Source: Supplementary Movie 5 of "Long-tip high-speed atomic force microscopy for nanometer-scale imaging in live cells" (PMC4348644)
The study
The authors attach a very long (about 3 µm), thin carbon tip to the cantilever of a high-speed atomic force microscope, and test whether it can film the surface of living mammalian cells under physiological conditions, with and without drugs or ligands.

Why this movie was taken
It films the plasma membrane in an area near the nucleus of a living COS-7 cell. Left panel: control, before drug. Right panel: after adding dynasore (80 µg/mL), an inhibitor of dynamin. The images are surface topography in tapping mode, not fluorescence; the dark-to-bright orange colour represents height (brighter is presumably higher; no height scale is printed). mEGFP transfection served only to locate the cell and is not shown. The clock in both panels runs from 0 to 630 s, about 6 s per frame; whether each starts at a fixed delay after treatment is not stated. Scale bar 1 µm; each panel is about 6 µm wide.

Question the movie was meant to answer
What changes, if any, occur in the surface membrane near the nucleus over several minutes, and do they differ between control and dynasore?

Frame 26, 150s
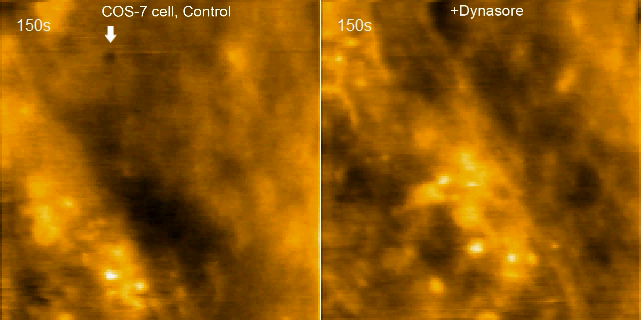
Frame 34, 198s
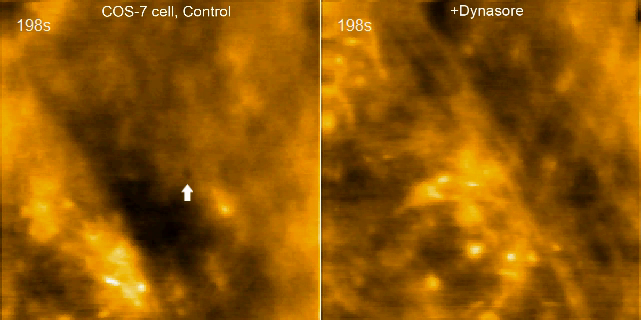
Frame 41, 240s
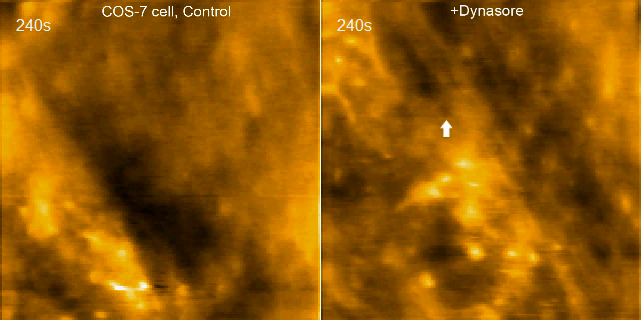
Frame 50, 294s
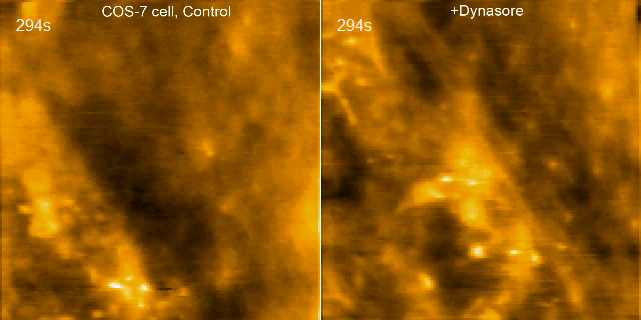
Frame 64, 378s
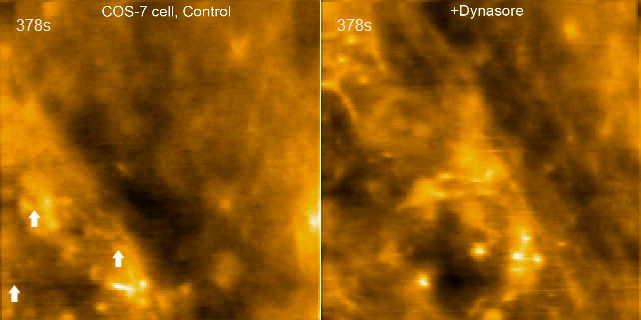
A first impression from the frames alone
Post-pit swelling seems to depend on location: common on smooth membrane, not seen around the raised patch. Seen in frames: closures followed by a bulge (about 138, 174, 264, 342, 486, 528, 618 and 624 s) lie on the smoother membrane above, on the far flank of, or beyond the trough. Pits beside and beyond the raised patch (lost about 78, 174, 216-222 and 240 s) flatten without a clear bulge. One smooth-membrane closure (about 366 s) also lacks a bulge. Known: labelled COS-7 cells show actin-driven capping of some coated pits. Inference: one cell may use two closure modes set by local cortex, tension or crowding below, or the pits may belong to different pathways. The notes record each closure but not this spatial split. Caps may simply be harder to see on lumpy ground, although the sites beyond the patch lie in a low, fairly dark area.

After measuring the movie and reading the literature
Pits near a cell's bumpy patch rarely bulge
In one filmed cell, 12 of 17 membrane pits on the smooth side closed under a brief bulge against 1 of 13 on or beyond a bumpy patch, but the pattern was not repeated elsewhere, the same smooth spot could close either way, and both ways of closing are already known.

What did not hold comes first. The pattern is from one cell and could not be repeated; its cause is untested; and measured roughness does not predict caps by site (p=0.16). If the line between zones is left free, as is fair for a boundary noticed afterwards, p is 0.11 to 0.18.

What is seen is nevertheless real in this cell. On the smooth side, many small round pits do not simply vanish: within one or two frames a bump some 290 nm wide stands where the hole was and lasts several frames. On the raised lumpy patch and the low ground beyond it, pits usually leave level or slightly sunken membrane. A net bulge follows 12 of 17 smooth-side closures and 1 of 13 patch-side closures, or 11 of 14 sites against 1 of 6 (p=0.018). All eight named bulges are there; two more bulges and one flat smooth closure had been missed.

The obvious objection, that lumps hide caps, does not hold: an average cap added artificially was recovered 89% of the time on patch-side ground and 94% on smooth ground. Open time is a partial confound: 8 of 13 patch-side pits were marked for three frames or fewer, against 2 of 17. Among longer-lived pits the difference remains, 11 of 15 against 0 of 5.

Place is not a fixed switch. Both smooth sites with repeated pits capped and later closed flat, and the paper's own traces show mixed endings. In the largely smooth Rab5(Q79L) cell only 1 of 32 closures scored as a bulge, and in the washout of this same cell none of 18, although the score would have found 91-98% of typical caps there. Smooth membrane is therefore not sufficient.

The source paper reports and plots both endings; nothing I saw says where each occurs. The nearest later paper, PMC5953504, explains most of it: in COS-7 cells caps come with an actin burst, and pits in high basal actin close without swelling. A cortex varying over micrometres would produce such a patchwork. That is inference: nothing here labels actin, clathrin or caveolin, and patch-side pits may be hot spots, hollows between lumps, or another pathway. That paper's rule that capped pits rarely re-open is not visible here (4/10 capped, 7/16 uncapped).

Verdict: a real uneven spread of two known endings in one cell, suggestive as spatial organisation, unreplicated.

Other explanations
1. Chance plus few sites: 6 patch-side sites, one cell, line chosen after the fact (p=0.11-0.18). About 25%.
2. Different structures: patch-side pits look wider, irregular and recurrent: clathrin hot spots, fluctuating hollows between lumps, or another pathway. Size not established, because the width measure leaked into low ground. About 15%.
3. Short open time: 8/13 patch-side pits were marked 3 frames or fewer against 2/17 smooth, and on smooth ground rise grows with marked time (rho 0.59, p=0.012). Against: among pits of 4 frames or more caps are still 11/15 vs 0/5. About 10%; may contribute.
4. Caps hidden by rough ground: full caps found in 89%. About 5%; half-height caps would be missed on both grounds (37% and 39%).
5. Tip or scan artefact: bulges last several frames, are round and follow marked pits; unlikely.

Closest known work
Nearest: PMC5953504 (passages opened), HS-AFM with fluorescence in COS-7. Same: capping in about 55% of closures, swelling about 378 nm wide and 38 nm high, uncapped and re-opening closures, hot spots; no swelling where basal actin around the pit is high. Differs: no map of cap use against surface relief in what I read; capped pits there tend not to re-open, not seen here.
PMC10393992 (opened): COS-7, about 70% asymmetric bulge, 20% symmetric with weak bulge, 10% no detectable bulge; needs Arp2/3, N-WASP and CIP4. No spatial analysis in the passages read.
PMC6593877 (passages): ion-conductance imaging of COS-7 pits; no such split in the passages read.
PMC9217951 (abstract only): actin assembles at only some endocytic sites; not topography.
PMC2731173 (abstract only): coated pits versus plaques.
Left as new: only the uneven spread of the two endings across one cell's surface.

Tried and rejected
Rise over baseline alone: weak separation because patch-side pits start in dimples. Regression on zone, log open time and roughness: no coefficient significant, zone and roughness entangled. Measured roughness in place of zone: fails by site. Half-depth pit width: leaked into low ground. Cap versus re-opening: no inverse relation. Threshold-based open duration: unreliable with a poor baseline, arrow frames used instead.

